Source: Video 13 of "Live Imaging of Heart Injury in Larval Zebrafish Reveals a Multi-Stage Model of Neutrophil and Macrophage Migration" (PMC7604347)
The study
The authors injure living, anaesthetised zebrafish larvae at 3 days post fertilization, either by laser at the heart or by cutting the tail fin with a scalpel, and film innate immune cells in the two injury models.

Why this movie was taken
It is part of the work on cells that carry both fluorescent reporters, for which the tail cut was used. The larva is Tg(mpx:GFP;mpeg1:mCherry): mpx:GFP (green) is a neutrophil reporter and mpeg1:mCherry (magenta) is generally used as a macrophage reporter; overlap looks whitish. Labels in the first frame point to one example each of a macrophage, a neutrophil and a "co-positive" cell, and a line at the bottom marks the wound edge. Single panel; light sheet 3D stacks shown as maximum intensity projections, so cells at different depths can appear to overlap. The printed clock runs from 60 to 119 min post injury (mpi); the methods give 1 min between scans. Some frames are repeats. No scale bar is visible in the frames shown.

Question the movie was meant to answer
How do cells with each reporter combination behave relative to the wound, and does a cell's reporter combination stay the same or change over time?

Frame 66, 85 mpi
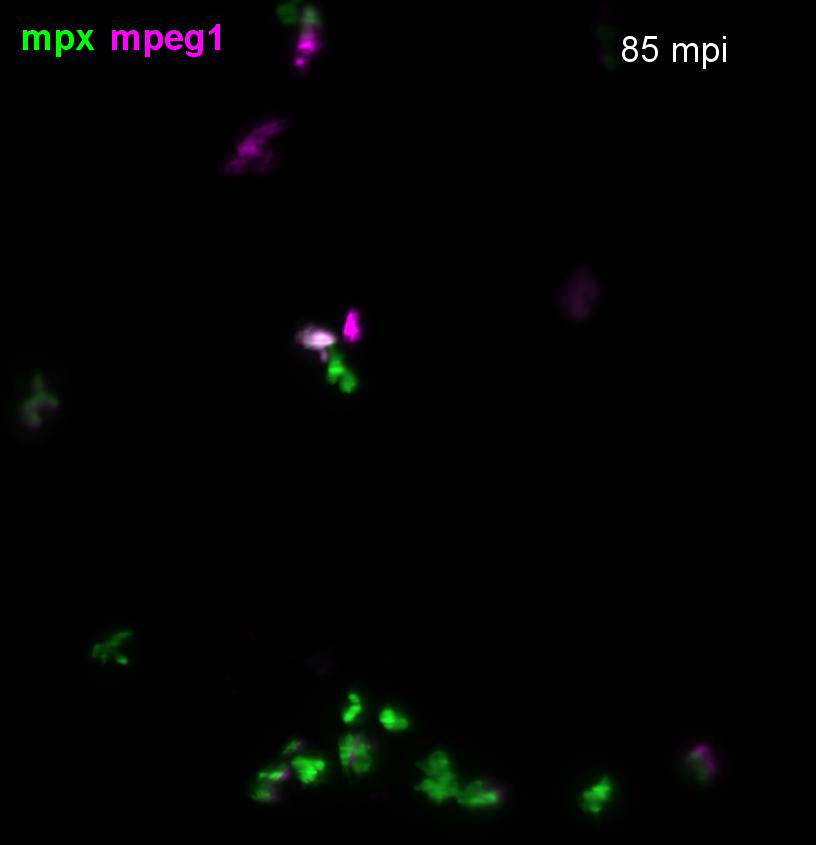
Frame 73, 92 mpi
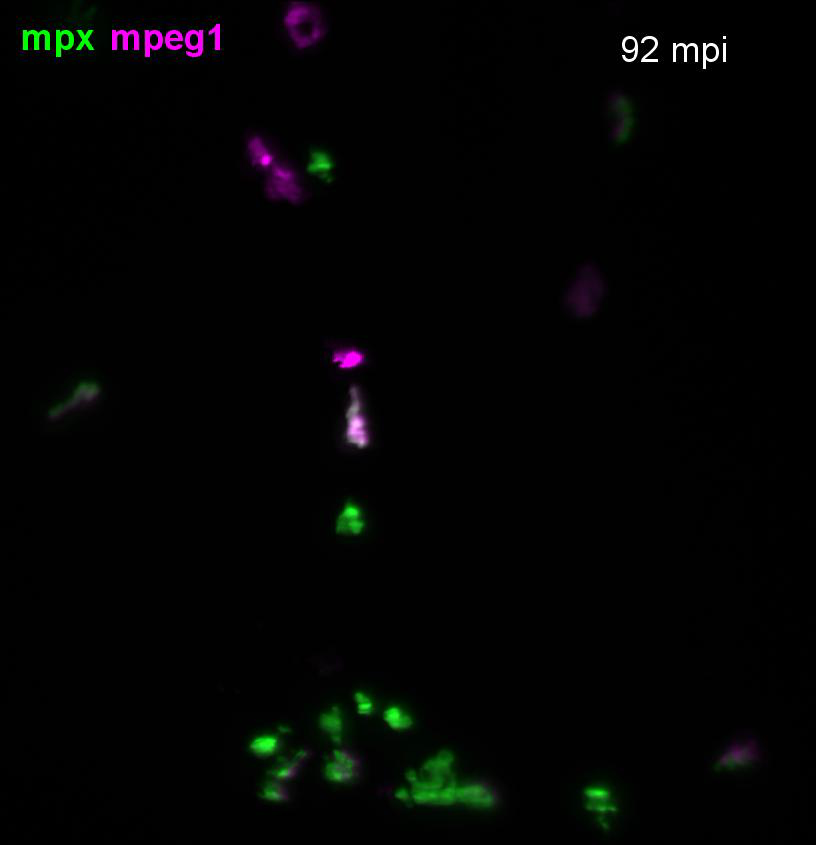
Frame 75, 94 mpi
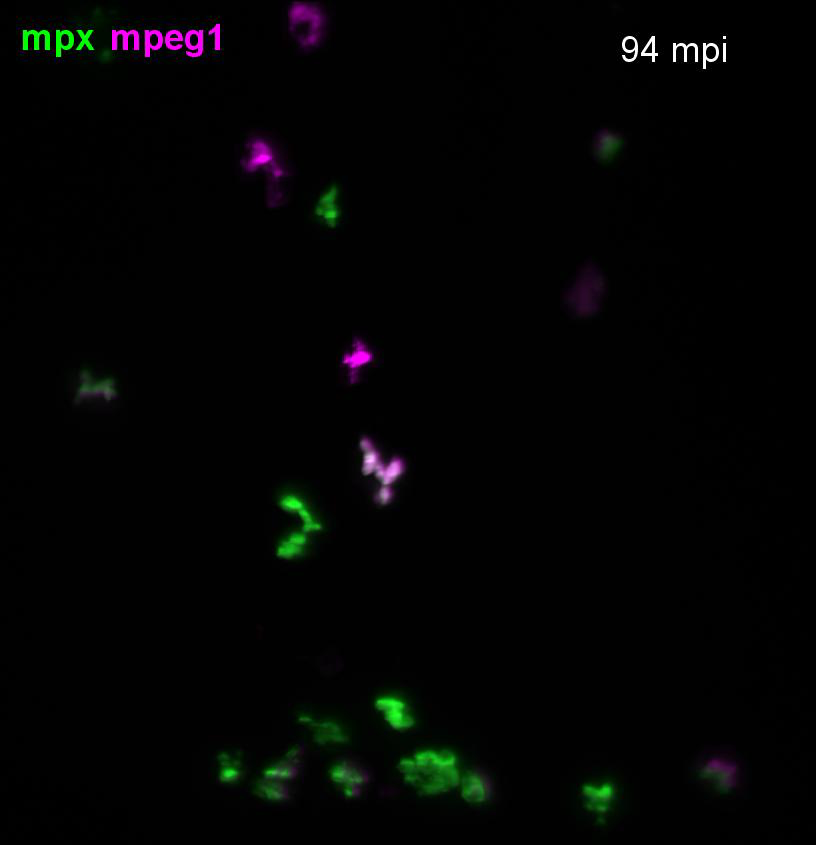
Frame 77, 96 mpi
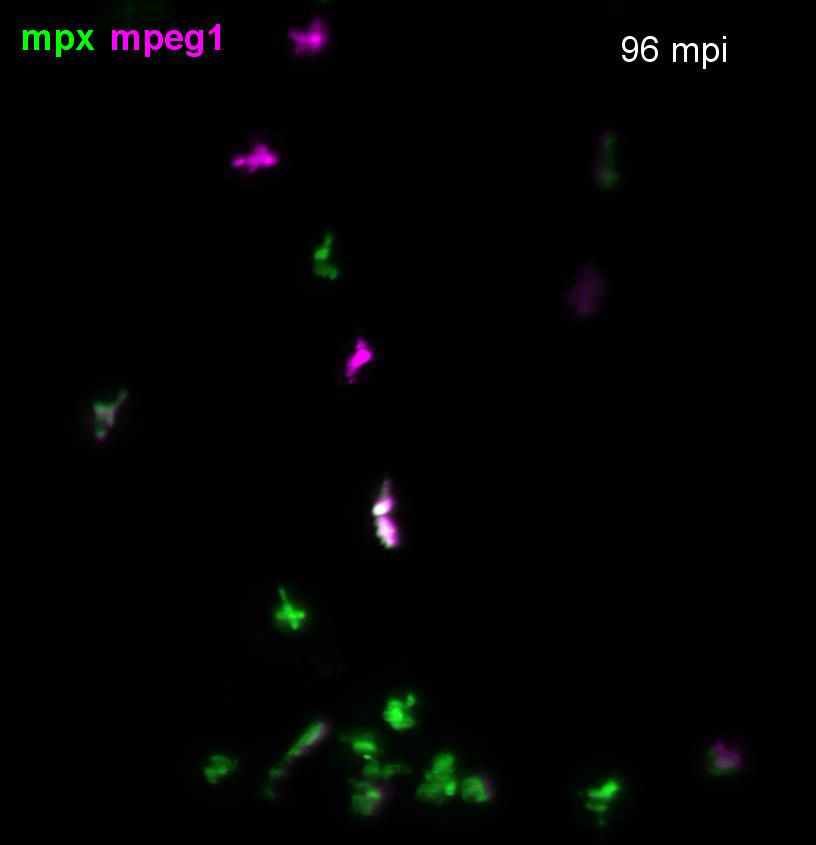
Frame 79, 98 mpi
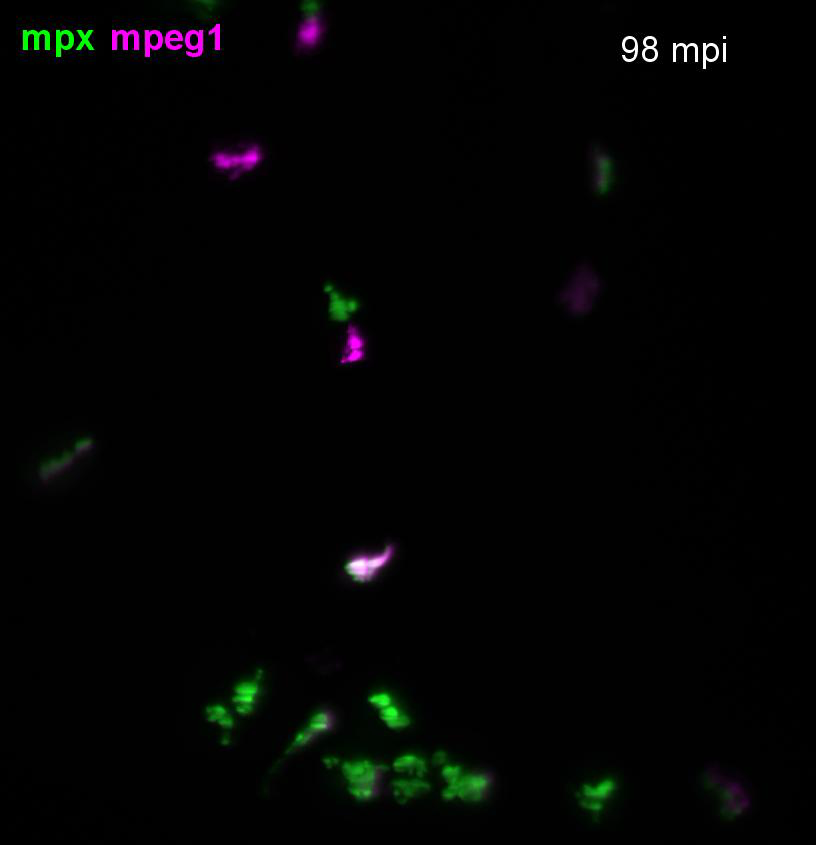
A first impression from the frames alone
The slow macrophage advances in steps that coincide with passing GFP-bearing cells. Seen: measured by eye on the contact sheets, the compact mpeg1 cell is nearly still around 90-96 and 109-114 mpi, but shifts woundward at about 85-90, 99-106 and 114-118 mpi. Each step overlaps a close encounter: the bright co-positive cell and a GFP-only cell in the first, a GFP-only neutrophil in the second, another neutrophil in the third. The notes treat these encounters singly and favour a shared cue for the second; the repetition reopens the contact idea. Against it, an earlier creep at 66-68 mpi had no obvious partner and was undone, and part of the second step follows separation. Inference: contact, a short-range signal from passing cells, pushing in a confined space, or pulses of a shared wound cue.

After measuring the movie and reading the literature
Macrophage steps overlap passing neutrophils, link unproven
One macrophage in a cut zebrafish tail fin moves in fits and starts, and three of its four forward runs happen with a neutrophil close by, but its fastest run has no neighbour and the closest overlap of all brings no advance.

The tests this idea most needs, 3D distance, many larvae and neutrophil depletion, cannot be run on this projection. Those that could be run are mixed and mostly against a link.

After a tail cut, neutrophils stream to the wound while macrophages follow more slowly. The first reader saw one mpeg1-only macrophage step woundward as GFP-bearing cells passed. I tracked that cell in every frame.

The stop-and-go motion is real. It is almost still at 90-95 and 109-114 min and advances at 83-88, 98-106 and 114-118 min by 41, 69 and 26 px, each time with a close neighbour. A stationary object rules out drift of this size.

But 3 of 4 runs, not all, have a partner. The supposed creep at 66-68 min is a 49 px run, the fastest, with no GFP-bearing cell within 130 px. The cell then loses 42 px, so the first accompanied step only regains ground. When the co-positive cell lies over it at 89-91 min it does not advance. It moves backward while the second neutrophil approaches, and keeps going after that cell separates.

In the link's favour, woundward velocity is higher with a neighbour within 30 px (5.4 against 0.2 px/min), and 3 of 3 encounter episodes are net woundward. The p values run from 0.017 over the whole movie to 0.088 in the reader's own window, 0.046 against detrended surrogates, and 0.13 without the third encounter. Direction alone gives 21/24 near and 19/35 far intervals, p 0.085. Three of four runs would overlap by chance with probability 0.23. Neighbour and macrophage displacements are uncorrelated (r 0.06), against pushing.

In Video 5, 0 of 2 macrophages move faster near neutrophils (Spearman 0.06 and -0.02; short clip). A second macrophage here lunges woundward during one close pass, then retracts; its longer advance had no close neighbour. The heart movie is not informative.

My best reading, about 70%, is ordinary intermittent macrophage migration along a line shared with many neutrophils. The cause is untested; a common cue is the main rival, and a weak contact effect is not excluded. The claim covers one macrophage.

The paper pools speed and meandering (Figures 5 and 7) and counts cells (Figure 2), but does not examine this coupling in what I read. Uneven macrophage motion tied to shape change is known (PMC8115330); what is left as new is one unproven overlap.

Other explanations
1. Shared woundward cue or phase mobilising both cell types (about 15%). For: the last two runs give nearly all the net advance while neutrophils head to the wound. Against: the macrophage is still at 109-114 min while neutrophils keep moving. No cue was imaged: untested.
2. Short-range signal or contact from passing neutrophils (about 10%). For: near/far woundward velocity; 3 of 3 encounter episodes net woundward; the 98-106 run spans contact; the 114 run begins as the gap shrinks from 73 to 30 px. Against: 1 of 4 runs, the fastest, has no partner; 9 of 24 near intervals not fast; no advance at closest overlap; backward motion during one approach (95-98 min); motion continues at 104-106 min after separation (gap 35-52 px); 0 of 2 in Video 5.
3. Mechanical pushing (about 3%). For: a neutrophil lies directly behind at 99-103 and 115-117 min. Against: close neighbour and macrophage displacements are uncorrelated (r 0.06, n 15); motion at 114-115 min starts before overlap.
4. Drift or segmentation artefact (about 2%). Against: stationary object; runs visible by eye. Merging affects only 89-91 min.

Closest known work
Nearest: PMC8115330 (opened by keyword). Zebrafish macrophages tracked every minute change shape repeatedly and speed rises with shape change, including a tail-cut group. Same: uneven macrophage motion. Different: no neutrophil proximity analysis in the passages read. Left as new: only the partial overlap of one macrophage's runs with neutrophil passes, not established as a link.
PMC7917198 (opened by keyword): neutrophil and macrophage tracking after tail wounding in tlr2/myd88 mutants; distant macrophages slower; no contact analysis in the passages read.
PMC7604347 (source, opened): pooled speed and meandering only.
PMC6746390 (abstract only): neutrophil-macrophage tethering and conidial shuttling with altered phagocyte mobility, in infection.
Eight searches showed no paper tying macrophage steps to neutrophil passes; the search covers titles and abstracts only.

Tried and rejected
Cannot be run here, and needed: 3D distance (projection only), many cells and larvae, neutrophil depletion, receptor inhibition. Run: time-shift and phase-surrogate nulls, leave-one-encounter-out, direction-only, push correlation (r 0.06), Video 5 speed-gap. Whole-movie circular shift was discounted because encounters and net advance both sit in the second half. Lag correlation peaks broadly at 0 to +1 min (r 0.38-0.39), too broad to order cause and effect. Second-macrophage data after about frame 95 rejected: the tracker jumped to another cell.

